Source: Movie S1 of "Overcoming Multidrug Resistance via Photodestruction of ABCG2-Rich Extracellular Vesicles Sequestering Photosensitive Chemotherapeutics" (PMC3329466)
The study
The authors work with MCF-7/MR cells, a mitoxantrone-resistant human breast cancer line. Attached neighbour cells form extracellular vesicles (EVs) between them; the EV membrane is part of these cells' plasma membrane and is rich in the drug pump ABCG2. The study tests what light does to cells loaded with fluorescent, light-sensitive anticancer drugs.

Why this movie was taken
It follows live cells during continuous illumination. The cells were given 10 µM C-1371, a drug carried by ABCG2, for 24 h beforehand so that it could build up in EVs. Green is the drug's own fluorescence; there is no separate membrane or nuclear marker. The blue light (excitation around 470 nm) both excites the fluorescence and is the treatment. Single panel, widefield, ×630; one image every 5 s, 120 frames, 10 min in total. Printed labels: EV, and N (not defined in the caption, most likely the nuclei of the EV-forming cells). Labels stay at fixed positions. Scale bar 10 µm.

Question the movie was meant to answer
Does continuous blue light change the drug-loaded EVs and where the drug fluorescence is found, and if so, how and when?

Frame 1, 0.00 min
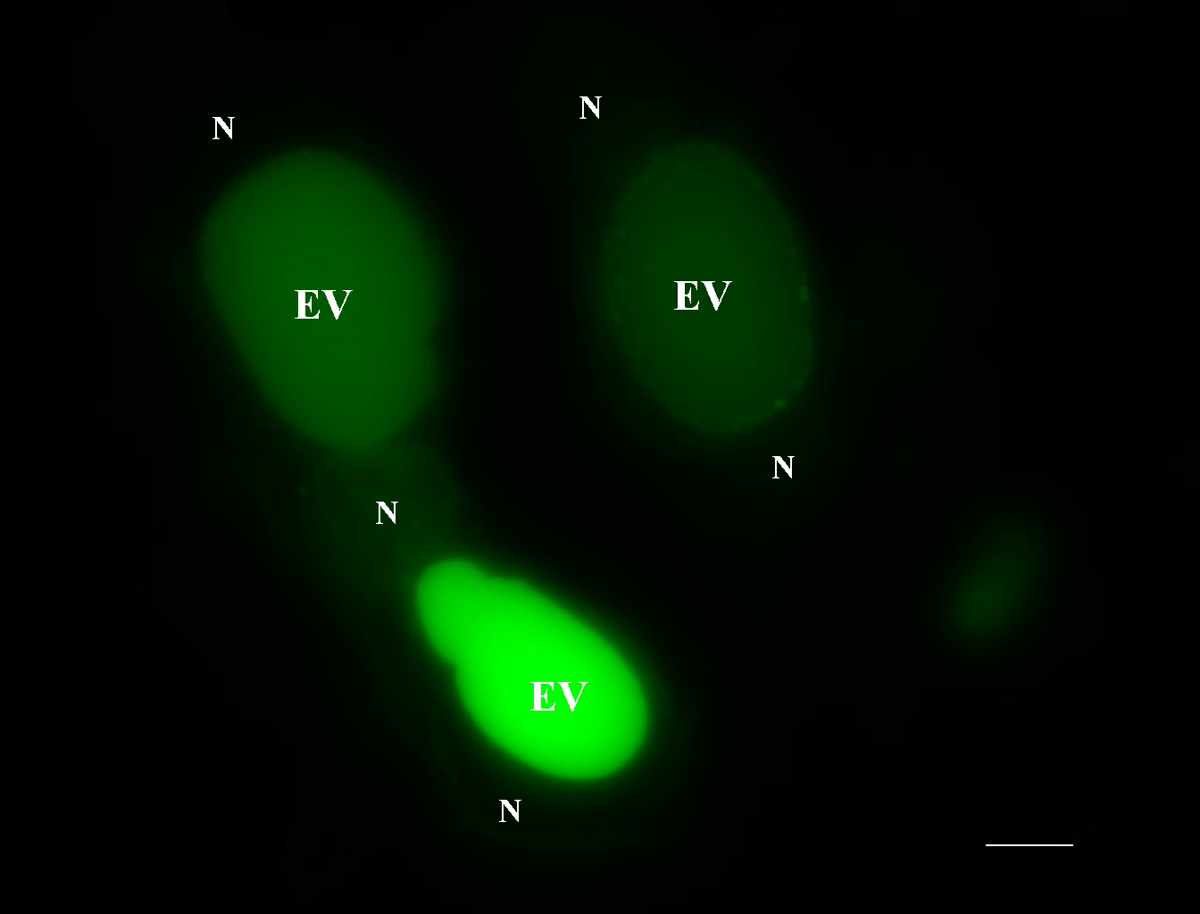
These drug-resistant breast cancer cells keep C-1371 away from their interiors by sequestering it in sealed lumens they share with their neighbours. From other work on these cells, tight junctions seal each vesicle, and ABCG2 in the membrane facing it uses ATP to pump substrate out of the cytoplasm and into the lumen (PMC3025911). Concentrating the drug there depends on both active pumping and an intact membrane that limits leakage back.

After 24 h of loading, that barrier appears to be holding. Three labelled vesicles, each roughly 30–36 µm long, are filled with drug fluorescence up to smooth, sharp borders, while the flanking cells and their presumed nuclei are nearly dark. Loading is uneven: one lobed vesicle is far brighter than the other two, perhaps because of differences in pump activity, age, volume or sealing. Its core is close to saturation, so small early losses there could go unseen. The dimmest vesicle has small bright dots along its rim, possibly drug bound to membrane or held in the microvilli-like folds known to project into these lumens (PMC3025911). The faint haze between two vesicles could be a little cytoplasmic drug or out-of-focus light.

The experiment now asks whether exciting the drug damages its own container. Excited C-1371 might generate reactive oxygen that attacks the membrane, as other imidazoacridinones do in solution (PMC4459871); release into cells would then have to be distinguished from simple photobleaching.

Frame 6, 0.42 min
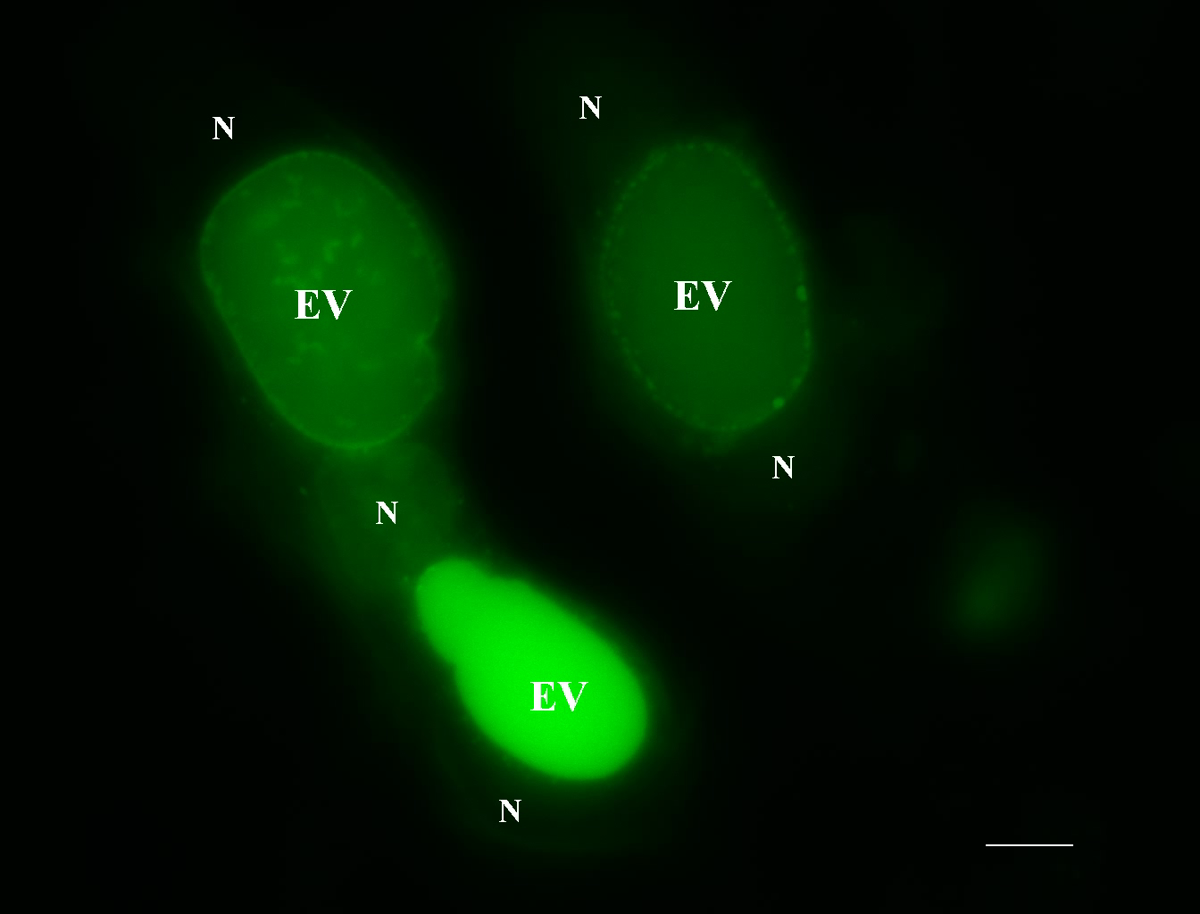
Within 25 s of illumination, the drug in or beside the vesicle membrane begins to fluoresce more strongly, while the vesicles stay closed. From about 0.25 min the larger, moderately loaded vesicle gains a thin bright rim and then irregular patches across its face, probably membrane folds or microvilli seen face-on. The dots lining the dimmest vesicle also strengthen. Excited C-1371 may be binding to altered membrane, or converting there into a brighter photoproduct. A focus shift shared by the whole field fits poorly, because the dimmest vesicle's dots were already sharp at the start and stay so.

The cytoplasm beside all three vesicles brightens too, roughly doubling from a very faint start, and most visibly between the two vesicles on the left. This is unlikely to be bulk leakage: the two dimmer lumens also gain, by roughly a quarter and a half, and an isolated out-of-focus body brightens slightly. A gain in so many places suits drug that is becoming more fluorescent where it already sits, and a general increase in detection is not excluded. The brightest vesicle keeps its shape, and near-saturation limits what its brightness can tell us.

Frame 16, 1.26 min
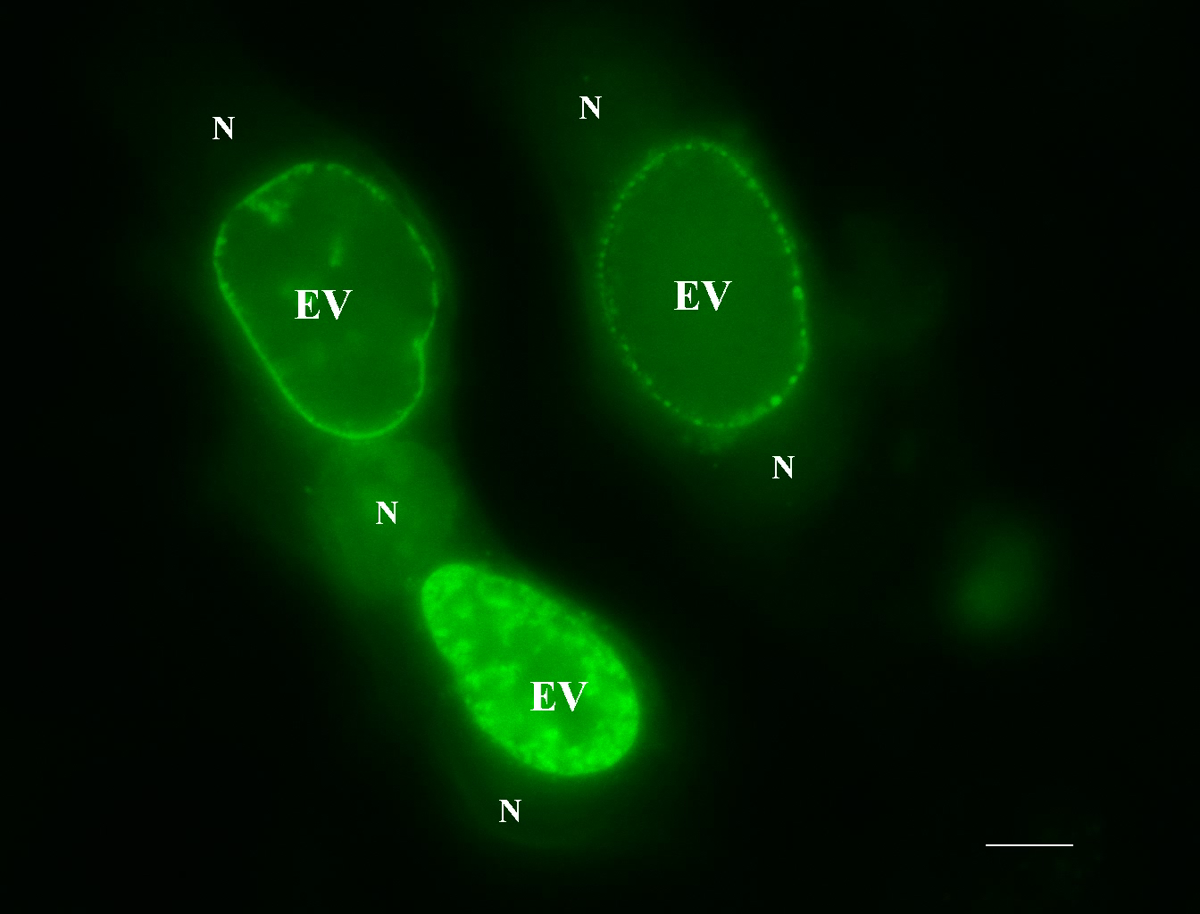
Light is changing both the vesicles and the fluorescence of the drug, but release is not yet established. The brightest vesicle holds steady until about 0.5 min and then dims progressively, losing roughly a seventh of its signal by now. As it dims it exposes bright patches that coarsen, probably drug retained on its membrane or in folds. Meanwhile the cell between the two left vesicles brightens by about half, and a rounded body, presumably its nucleus, emerges. The cells beside the right vesicle brighten at least as much in proportion, and an isolated out-of-focus body gains about a third. Leakage could contribute, but drug already in the cells becoming more fluorescent explains this shared rise as well. A related drug, C-1311, intercalates into DNA (PMC2362878), which could hold C-1371 in nuclei. Bleaching may account for part of the brightest lumen's loss.

The larger left vesicle shrinks by roughly 8% in length and width, its rim sharpens, and its scattered patches give way to a fold at one edge. The brightest vesicle contracts too, and the notch between its two lobes softens. Fluid loss through a damaged membrane would fit, leaving excess membrane to buckle. The right vesicle gains rim dots but barely changes size, which argues against a shared focus shift. Opposite changes in different compartments mean that a uniform detection increase cannot be the only cause.

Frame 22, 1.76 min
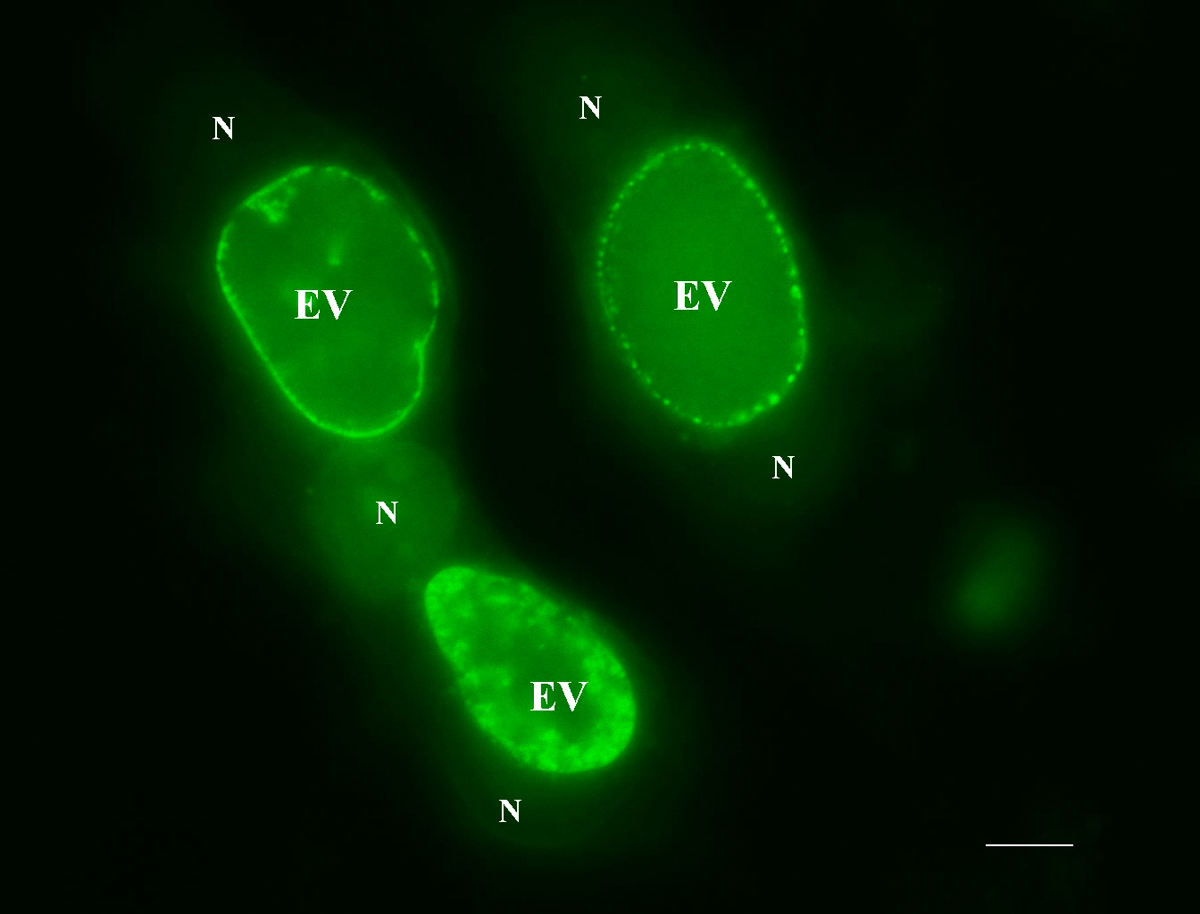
The vesicles still hold most of their drug and now diverge further. The right vesicle's lumen brightens steadily throughout this half minute while its outline stays nearly the same, and the larger left lumen brightens more weakly. Neither rise need mean more drug. Pumping would hardly speed up so suddenly after 24 h of loading, and the right lumen has not shrunk enough to concentrate its contents. More likely the light is making a brighter photoproduct, or relieving self-quenching as some crowded drug is destroyed or lost. Lumen brightness is therefore a poor measure of drug content.

The brightest vesicle continues to dim, mostly in its centre, leaving patches of drug along its edge, but it shows little further contraction. The left one shrinks only slightly and keeps its fold, so fluid loss, if that is the cause, is slow. The presumed nucleus between them holds steady or fades a little, while the cells beside the right vesicle still brighten slightly. Leakage is therefore not visibly accelerating, though bleaching could mask a small influx.

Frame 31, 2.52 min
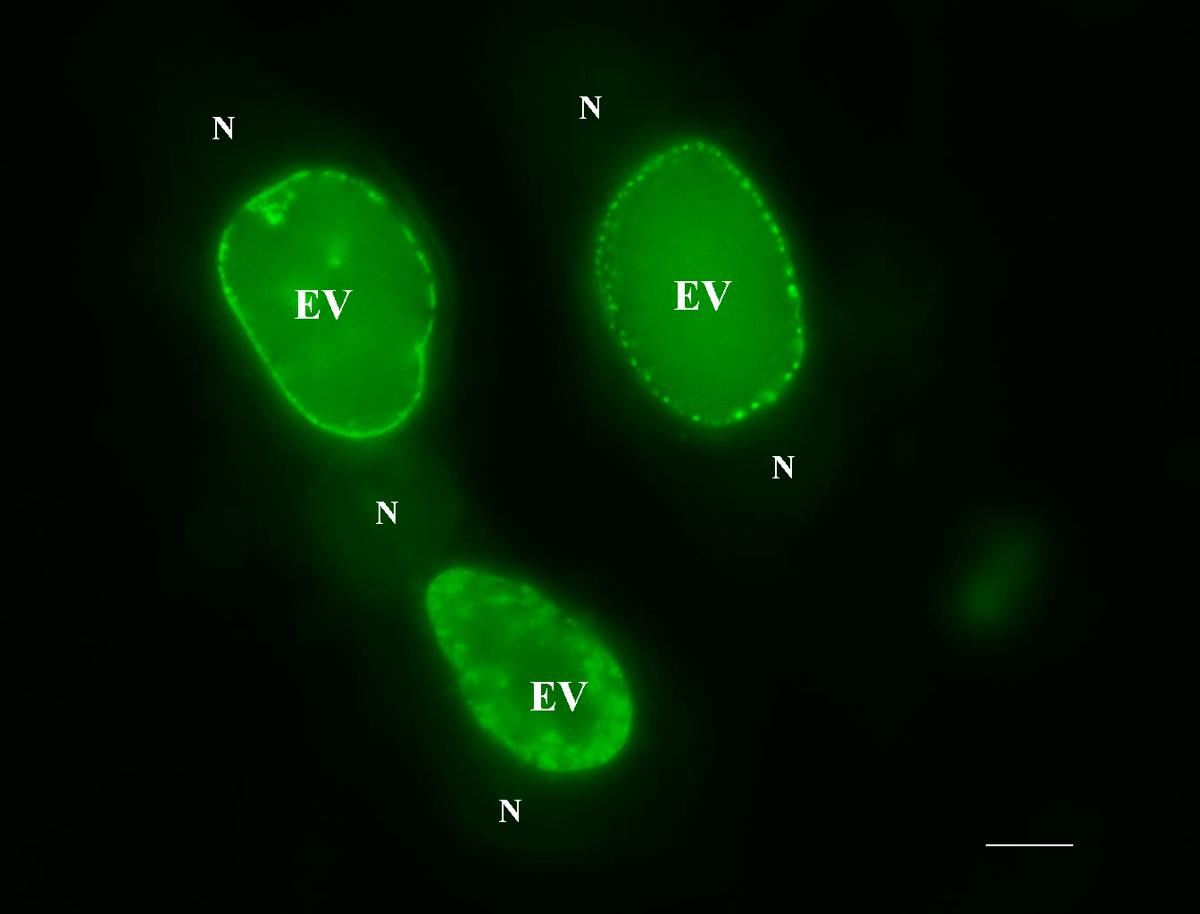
The vesicles remain closed, but the small pool of drug fluorescence in the cells is now running down. The presumed nucleus between the two left vesicles fades steadily until it is barely distinguishable, and the cytoplasm beside the right vesicle fades as well, so any leak no longer keeps pace with loss. Bleaching is the simplest cause, since an out-of-focus body well away from the vesicles fades too, though less; less glare from the dimming vesicle, or drug pumped back out by ABCG2, could contribute. The whole rise and fall fits drug already in the cells being converted to a brighter form and then bleached at least as well as it fits early leakage.

The brightest vesicle keeps its outline while its membrane-associated patches fade in place, which looks more like bleaching than emptying. The other two lumens still brighten slightly, so their rims and dots stand out less; the right one levels off at about 2.4 min. The larger left vesicle shrinks only marginally and its fold persists, consistent with a barrier that is perhaps strained but not open.

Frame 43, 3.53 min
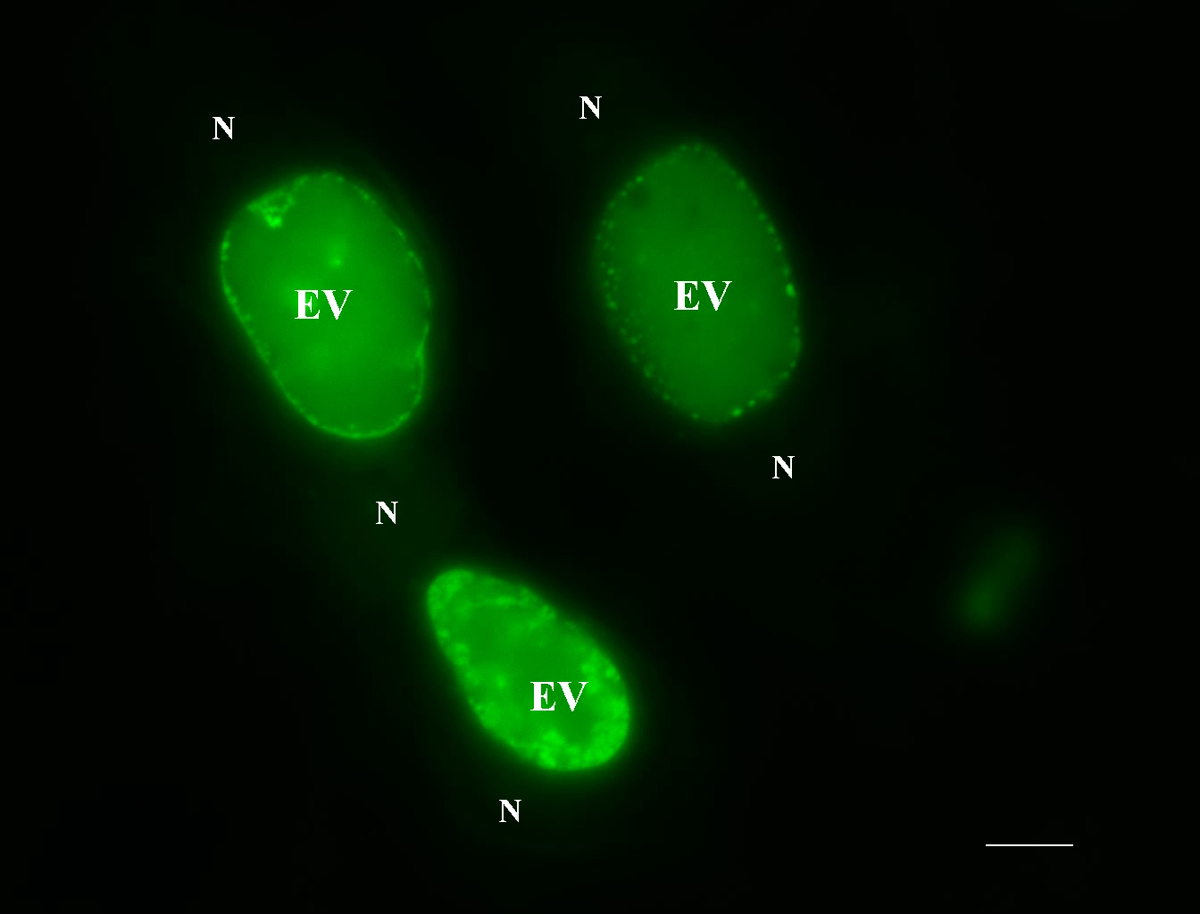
The vesicles have swapped courses while staying closed. The right one passes its peak: its lumen dims steadily from about 2.5–2.7 min and its rim dots weaken, while it narrows by only about 5%. The surrounding cytoplasm darkens too, so there is no sign that the missing drug has entered the cells; bleaching is the simpler explanation, though a dilute leak that bleaches quickly could be missed. The larger left vesicle's rim breaks into dots as membrane-associated drug fades, but its fold persists.

The most heavily loaded vesicle now rebrightens, in both its lumen and its patches. Bleached drug would not recover, so my bleaching account of its fading at 2.52 min was incomplete. A delayed release from self-quenching, or photoproduct build-up, would fit a vesicle with more drug to use up.

From about 3.0 min a round dark spot forms just inside the right vesicle's edge, reaching about 3 µm across by 3.53 min, when a second, fainter one is starting beside it. They may be blebs of a bordering cell pushing into the lumen and displacing drug, perhaps an early sign of membrane damage.

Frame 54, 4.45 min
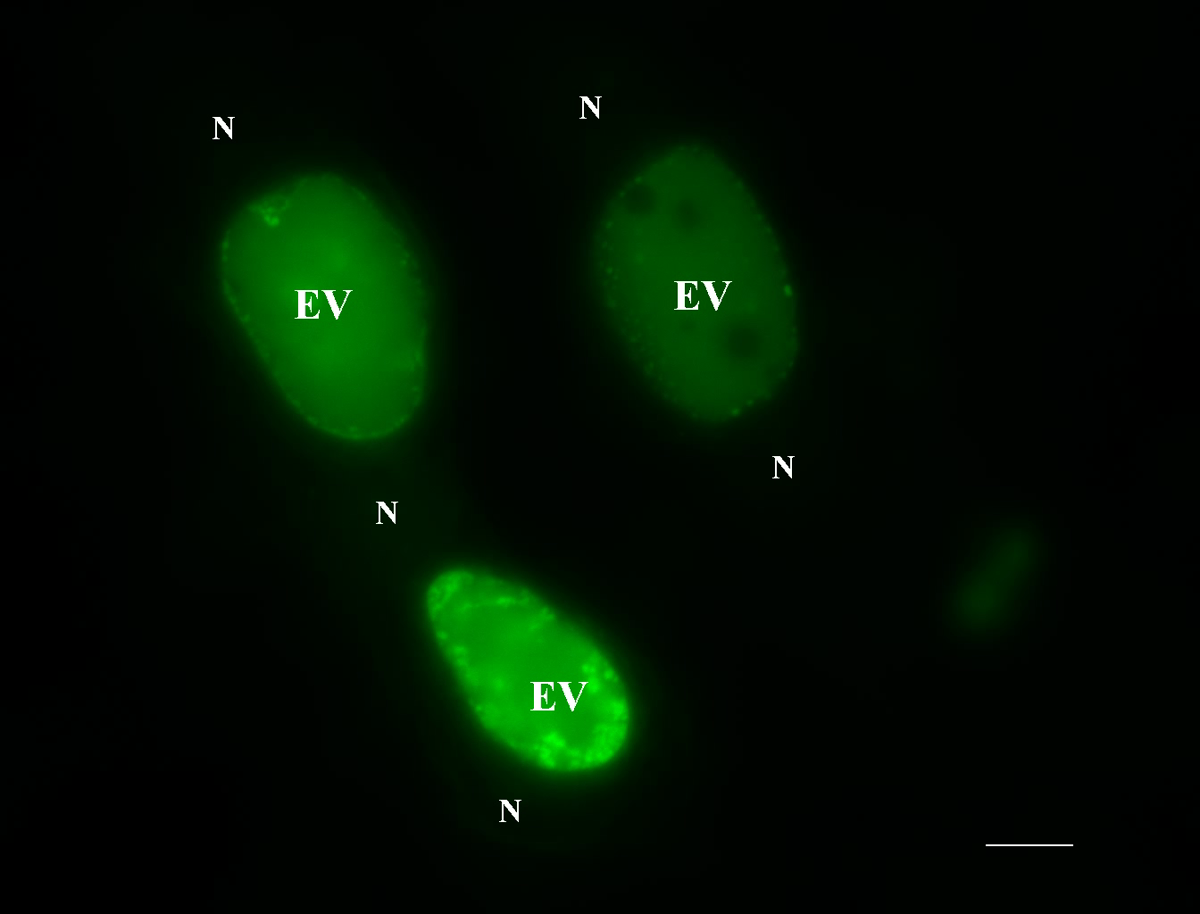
The cells bordering the right vesicle are probably blebbing into its lumen. The first dark spot widens to roughly 4 µm, the second beside it becomes clear by about 3.7 min, and a third, toward the opposite end, emerges around 3.8–3.9 min and reaches nearly 5 µm. Their roundness, gradual growth and fixed positions suit cytoplasm pushing out membrane that has detached from its actin cortex, perhaps after photo-oxidative damage. Spots away from the rim could arise from the vesicle's roof or floor. They stay dark, so drug is displaced rather than filling them, although fluid vacuoles would look similar.

The right lumen keeps dimming within a nearly unchanged outline. The larger left vesicle now follows it past its peak, its rim and fold fading fastest, so that fading may be lost signal more than unfolding. No cytoplasm brightens, so bleaching still explains this better than bulk release. The most heavily loaded vesicle peaks at about 3.7 min and then slips only slightly, keeping its shape; its glare could hide similar blebs.

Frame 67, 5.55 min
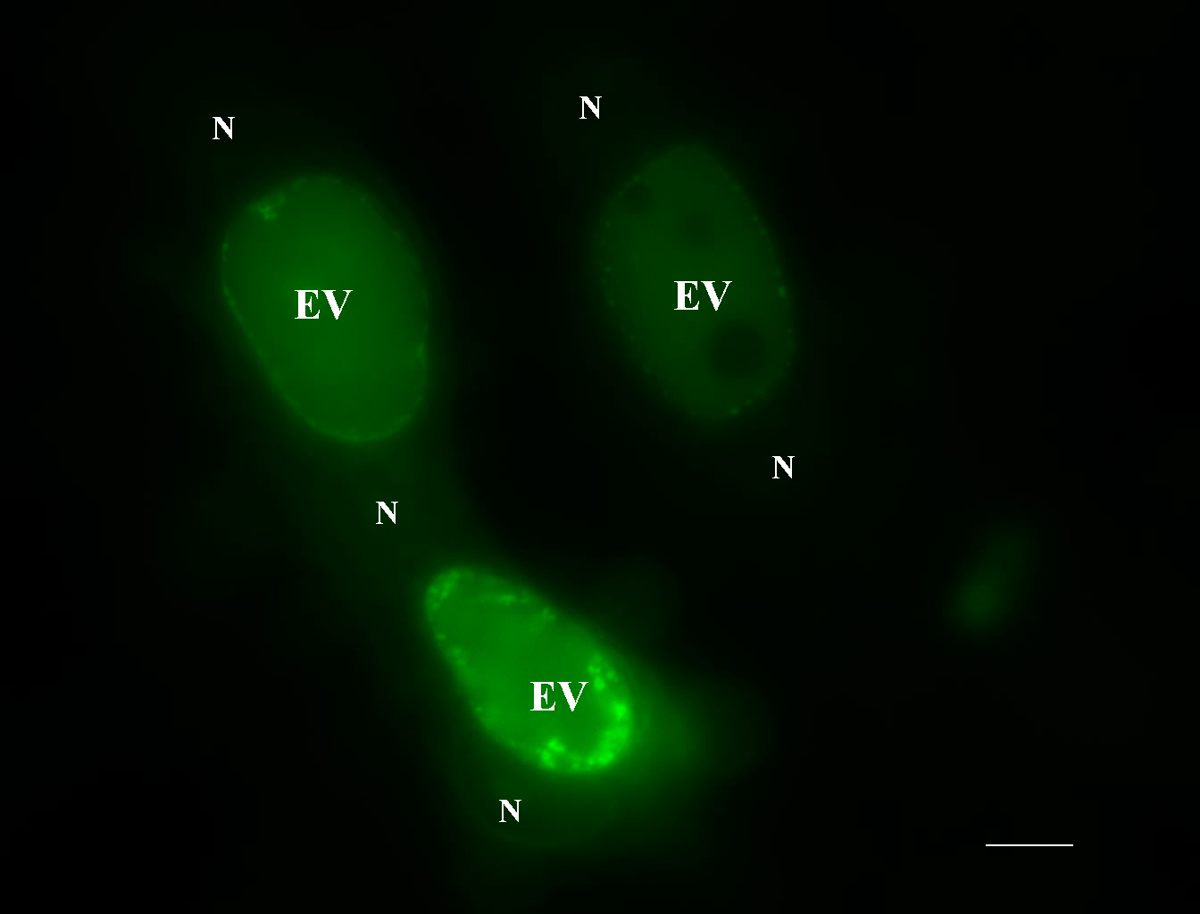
The most heavily loaded vesicle's barrier is now failing, and drug is probably entering the bordering cells. Outside its broad end, fluorescence almost triples within about 10 s, between 4.96 and 5.13 min, then keeps strengthening as the lumen dims. Neither bleaching nor glare from a dimming vesicle can produce this gain. Brightening of drug already in the cytoplasm is possible, but an abrupt signal strongest against the vesicle and extending outward fits leakage better. The vesicle keeps its outline, so its membrane has probably become permeable, perhaps through photo-oxidation, rather than burst.

In the same seconds two smooth domes, roughly 8–10 µm wide, become visible on the free edge of these cells and begin to enlarge. They are probably outer blebs that fill with leaked drug, and the damage to the cell cortex may not be confined to the vesicle.

The cytoplasm beside the other two vesicles also turns upward from about 4.6–5.1 min, more gradually, while their lumens dim and an isolated out-of-focus body hardly changes. Bleaching alone, my explanation at 4.45 min, therefore no longer suffices. Beside the right vesicle the rise is proportionately similar but starts from a very faint level, so leakage there remains uncertain. Its lower dark spot grows from about 5 to 6 µm, consistent with continued blebbing, while the upper two lose contrast.

